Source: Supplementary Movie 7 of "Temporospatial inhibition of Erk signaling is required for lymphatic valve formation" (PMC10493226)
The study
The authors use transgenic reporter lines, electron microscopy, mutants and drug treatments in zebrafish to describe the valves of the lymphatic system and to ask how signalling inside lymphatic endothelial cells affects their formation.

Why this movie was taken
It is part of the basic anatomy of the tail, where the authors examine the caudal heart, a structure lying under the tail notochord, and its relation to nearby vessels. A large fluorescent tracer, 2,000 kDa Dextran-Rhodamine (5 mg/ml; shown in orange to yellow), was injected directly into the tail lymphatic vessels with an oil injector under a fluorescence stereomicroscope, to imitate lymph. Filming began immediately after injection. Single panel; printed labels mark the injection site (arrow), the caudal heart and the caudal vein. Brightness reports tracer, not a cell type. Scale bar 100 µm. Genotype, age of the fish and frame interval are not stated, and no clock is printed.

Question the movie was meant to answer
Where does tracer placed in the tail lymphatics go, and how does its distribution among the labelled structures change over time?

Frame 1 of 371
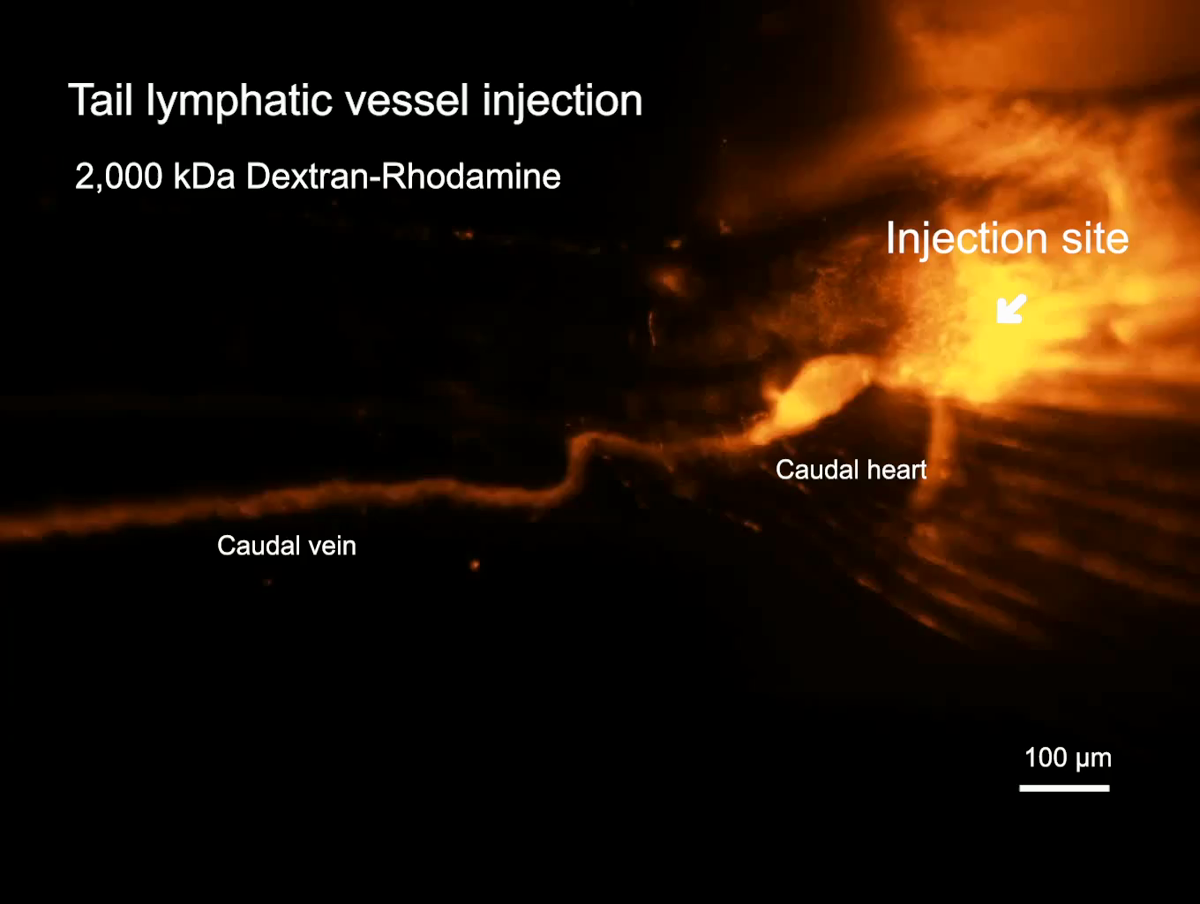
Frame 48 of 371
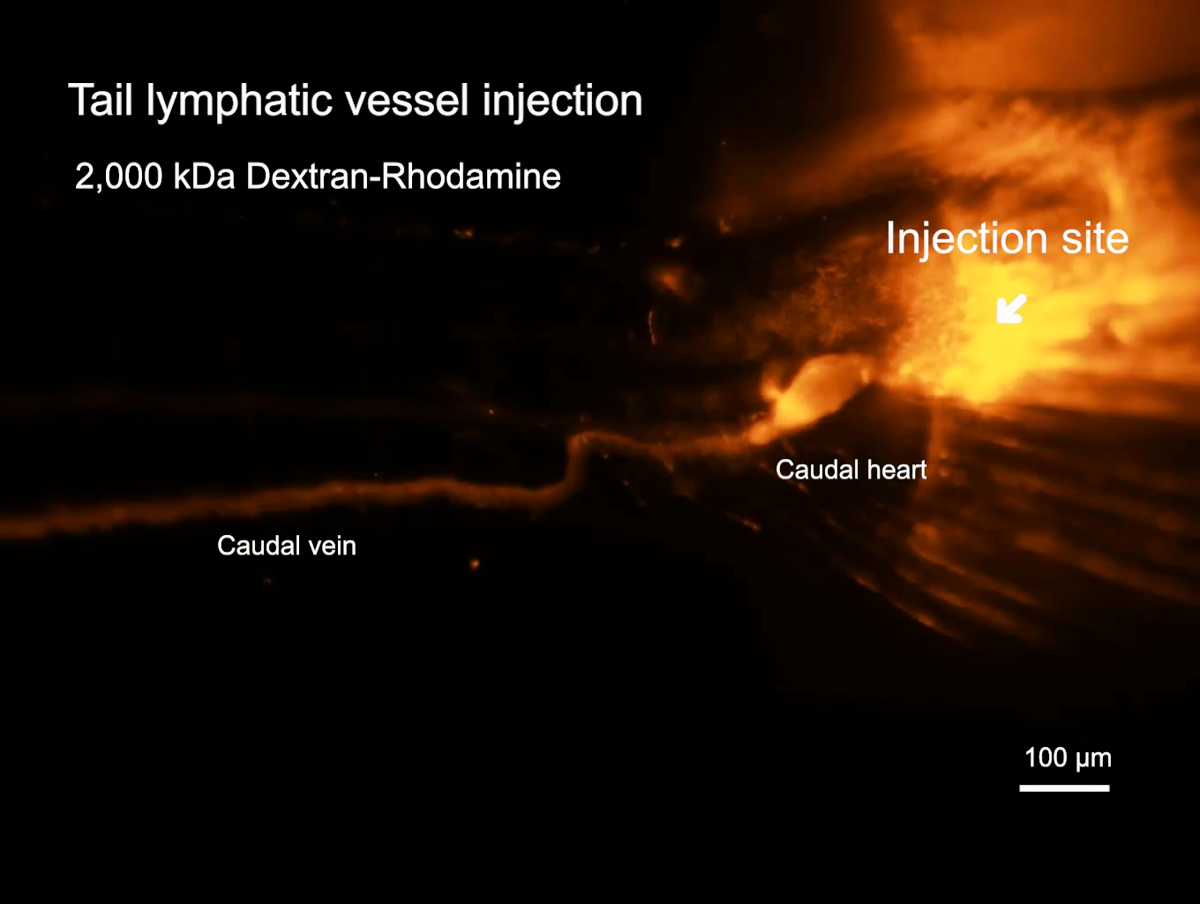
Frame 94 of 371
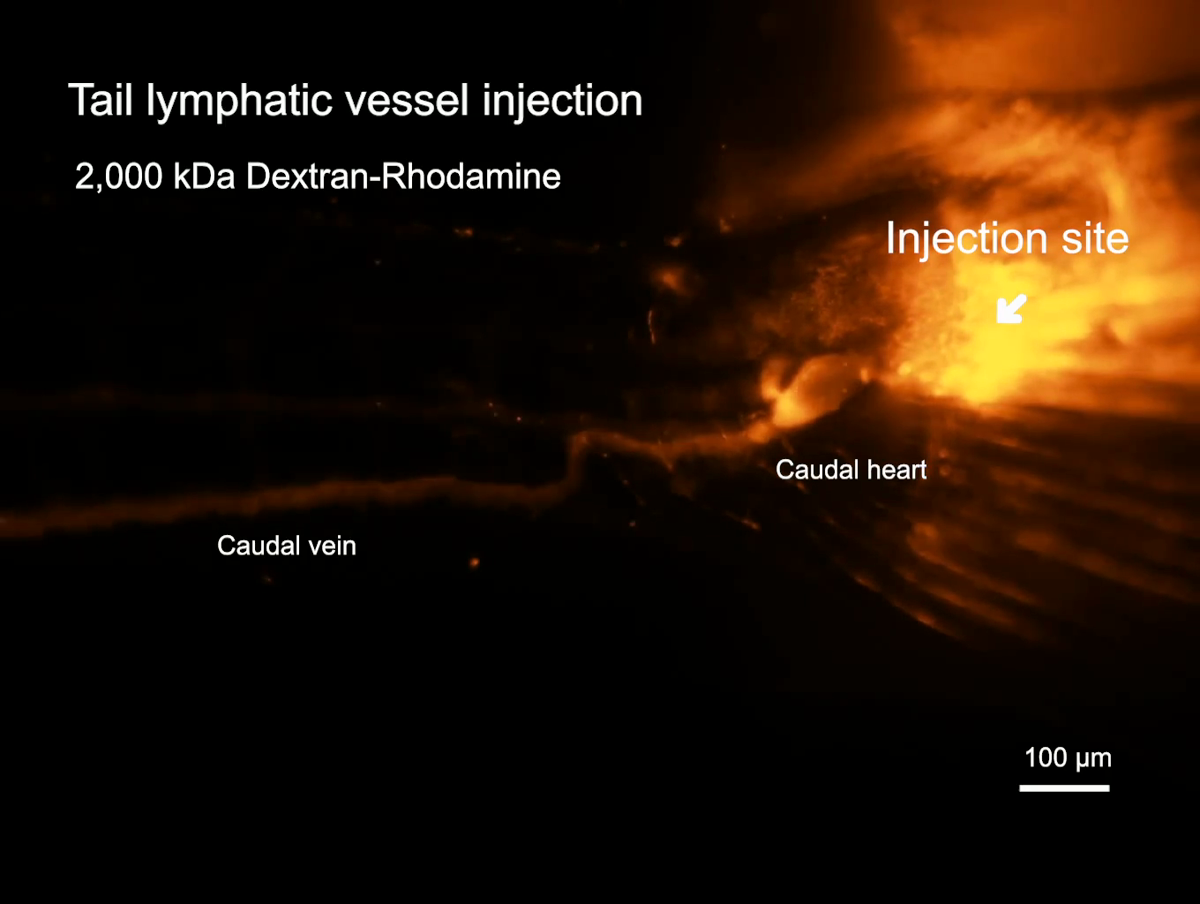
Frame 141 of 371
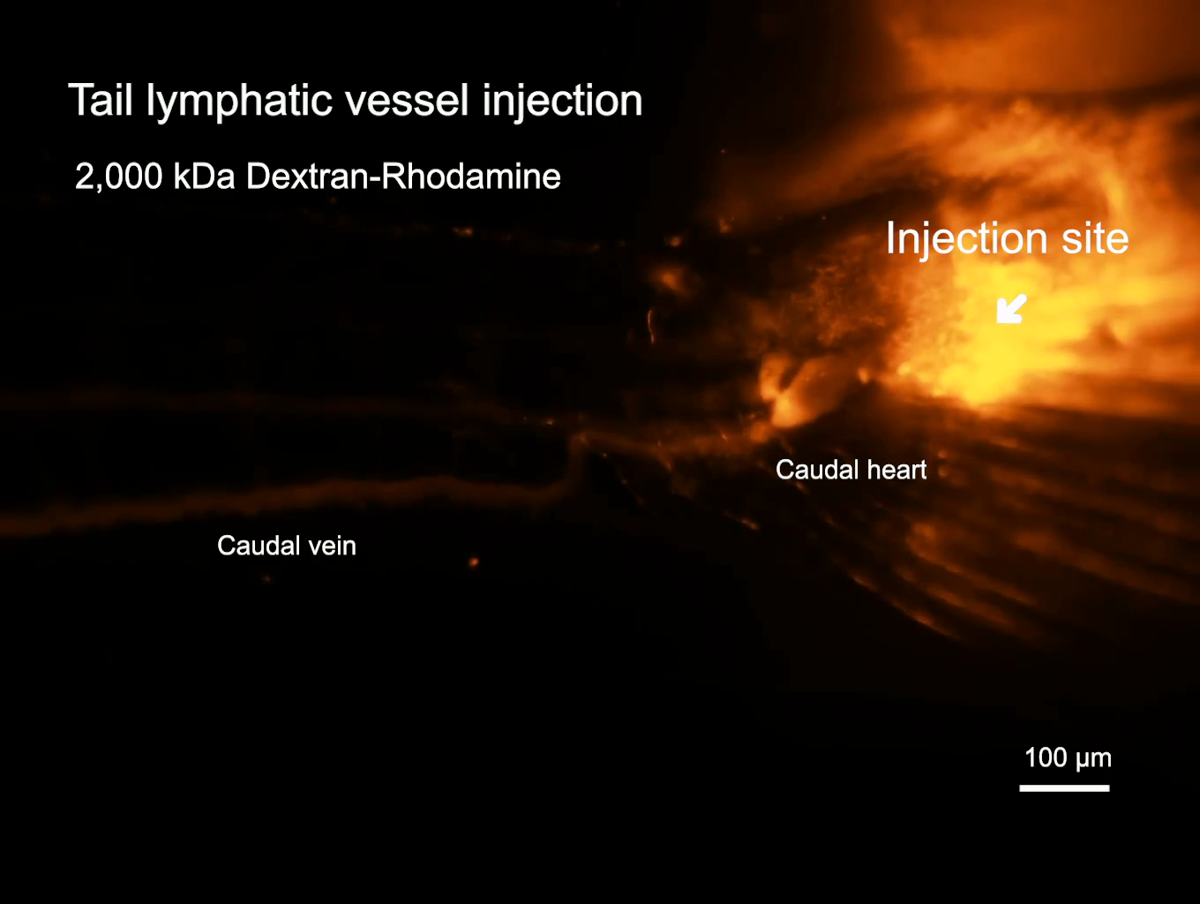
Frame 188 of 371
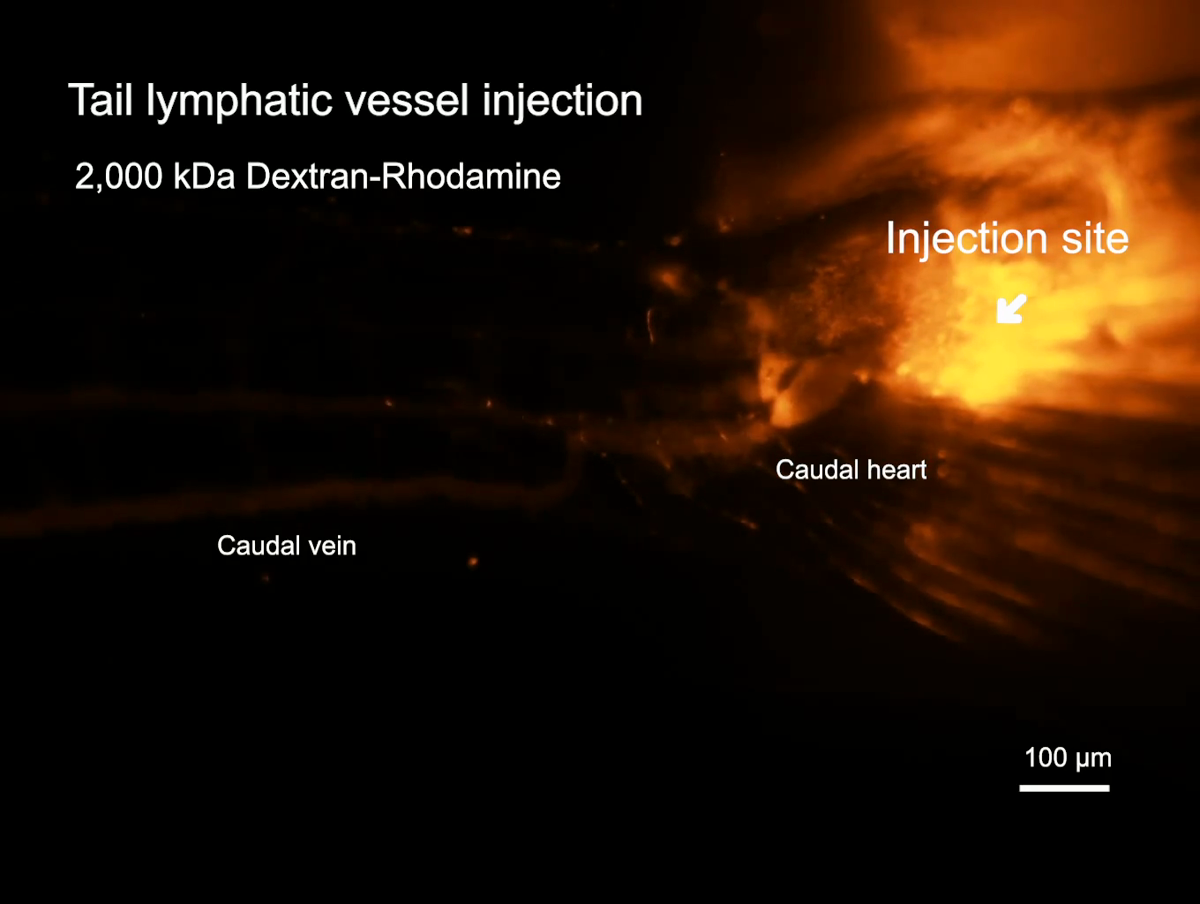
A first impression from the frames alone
Labelled slugs and unlabelled blood alternate in the vein right up to the outlet. Seen: the segment beyond the outlet is well labelled in some frames (1, 32, 64) and almost empty in others (11, 106), while the outlet or chamber stays loaded. My notes timed this at every 6 to 11 frames early on. Steady leakage into flowing blood would give a constant diluted stream. Inference: either the outlet closes for part of each cycle, or blood entering beside it and chamber fluid take turns. That makes this junction the best candidate for a working gate, although no leaflets are seen. It differs from simple drainage because two inflows seem to share one vein out of phase.

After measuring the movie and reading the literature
Tail lymph sac empties in separate pulses
In the one young zebrafish filmed, tracer left the lymph-filled "caudal heart" in about 17 separate puffs over the first 160 frames, each starting at the outlet and drifting away down the vein; what shuts the flow off between puffs was not seen.

Three things this report cannot show come first: no valve leaflet is visible, the timing of the second stream was not measured during the strong pulses, and the source of the rhythm is unknown. It is one injected fish, age and frame interval unstated, and none of three other movies could repeat the test.

The caudal heart of the zebrafish tail is a lymphatic sac that empties into the caudal vein. The source paper used this movie only to show that the two are connected. The first reader proposed that tracer leaves in slugs separated by unlabelled blood. The slugs are real. A kymograph shows bright and dim bands that begin at the neck of the sac and travel down the vein. Seventeen peaks and sixteen troughs occur in 160 frames, spaced irregularly, 4 to 15 frames apart. The bands arrive 2, 4, 7, 10 and 12 frames later at successive points, while strips beside the vein are flat; in 7 of 9 time windows the first stretch matches closely. A 12-frame encoding pattern blurs the exact rhythm but cannot make bands travel. Two slugs were followed breaking away from a still bright neck. Troughs keep 16-38% of signal near the outlet, so the gaps there are dim rather than empty. Only two of the reader's five example frames fit at the outlet.

Two findings bear on the cause. A second stream exists: in three of three stretches searched, particles pass under the chamber and join the vein at the outlet, though all after frame 200. And the chamber takes part: it loses tracer about twice as fast while the vein is bright. Two chamber particles also move in steps, but match the pulses only at a two-frame lead chosen afterwards, and just one passed a shift test.

The best reading, about 65%, is intermittent forward opening of the outlet valve. The paper supplies the valve by electron microscopy and reporter, and reports backflow of red cells when it is missing. So the reader's "candidate gate" is already identified there. An always-open junction with pulsing venous pressure would look the same here and stays open at about 22%; contraction of the sac as driver is unresolved, since its bright area shrinks slightly after each pulse, as washout would also do.

What is left as new beside the source, the only paper opened, is the pulsed forward output and the bypass stream. Older work on fish caudal hearts could not be reached and may already describe it. Two-colour recording of red cells and tracer with a heartbeat trace, in wild type and ephb4b mutants, would decide.

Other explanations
1. Junction always open; pulsing venous pressure or the side stream merely stalls lymph. It predicts the same pulses, gaps and stepwise chamber flow. Against: only that a valve exists here in the paper. This movie does not separate it from valve closure. About 22%.
2. Surges from injection pressure. Against: pulses persist over 100 frames with falling size. Not excluded, as needle state is unknown. About 8%.
3. Artefact of focus, motion, codec or display. Against: flat neighbouring strips and lags growing with distance. The 12-frame pattern distorts timing but cannot make travelling bands. Under 3%.
4. Slugs arising upstream of the outlet. Against: bands start at the neck. Under 3%.
As driver, compatible with the best reading: rhythmic chamber contraction. Thresholded chamber area falls just after V1 peaks (r -0.43 at lag 1), which contraction or tracer washout would both give. It is unresolved, not excluded.

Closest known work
PMC10493226 (source; the only paper opened, and the nearest): same movie and site, valve anatomy, and proof by mutant that the valve stops backflow. Left as new against it: forward output in separate slugs, their spacing, and the bypass stream joining at the outlet. Seen only as search results, not opened: PMC3578722 (review, vascular valves ensure one-way flow), PMC5663362 (mouse lymphovenous valve formation), PMC9393243 (swine thoracic duct flow under raised venous pressure); none concerns a caudal heart in the text shown. The source's refs 57 and 58 on the caudal heart of fish were not found and may already describe intermittent emptying, so novelty is unsettled.

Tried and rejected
Heart rate from arterial particles: no usable period. Contraction from thresholded area: confounded by washout. Neck brightness as ejection signal: weak, r -0.23 at lag 0. Beat in Movie 4: a 2.5-frame peak everywhere, so encoding, with sections mixed. Vein pulsation in wild-type Movie 14: undersampled. Phase of side-stream particles against V1: invalid because particles brighten V1. Real-time rate: frame interval unstated. Shift test for the second chamber particle: script failed.

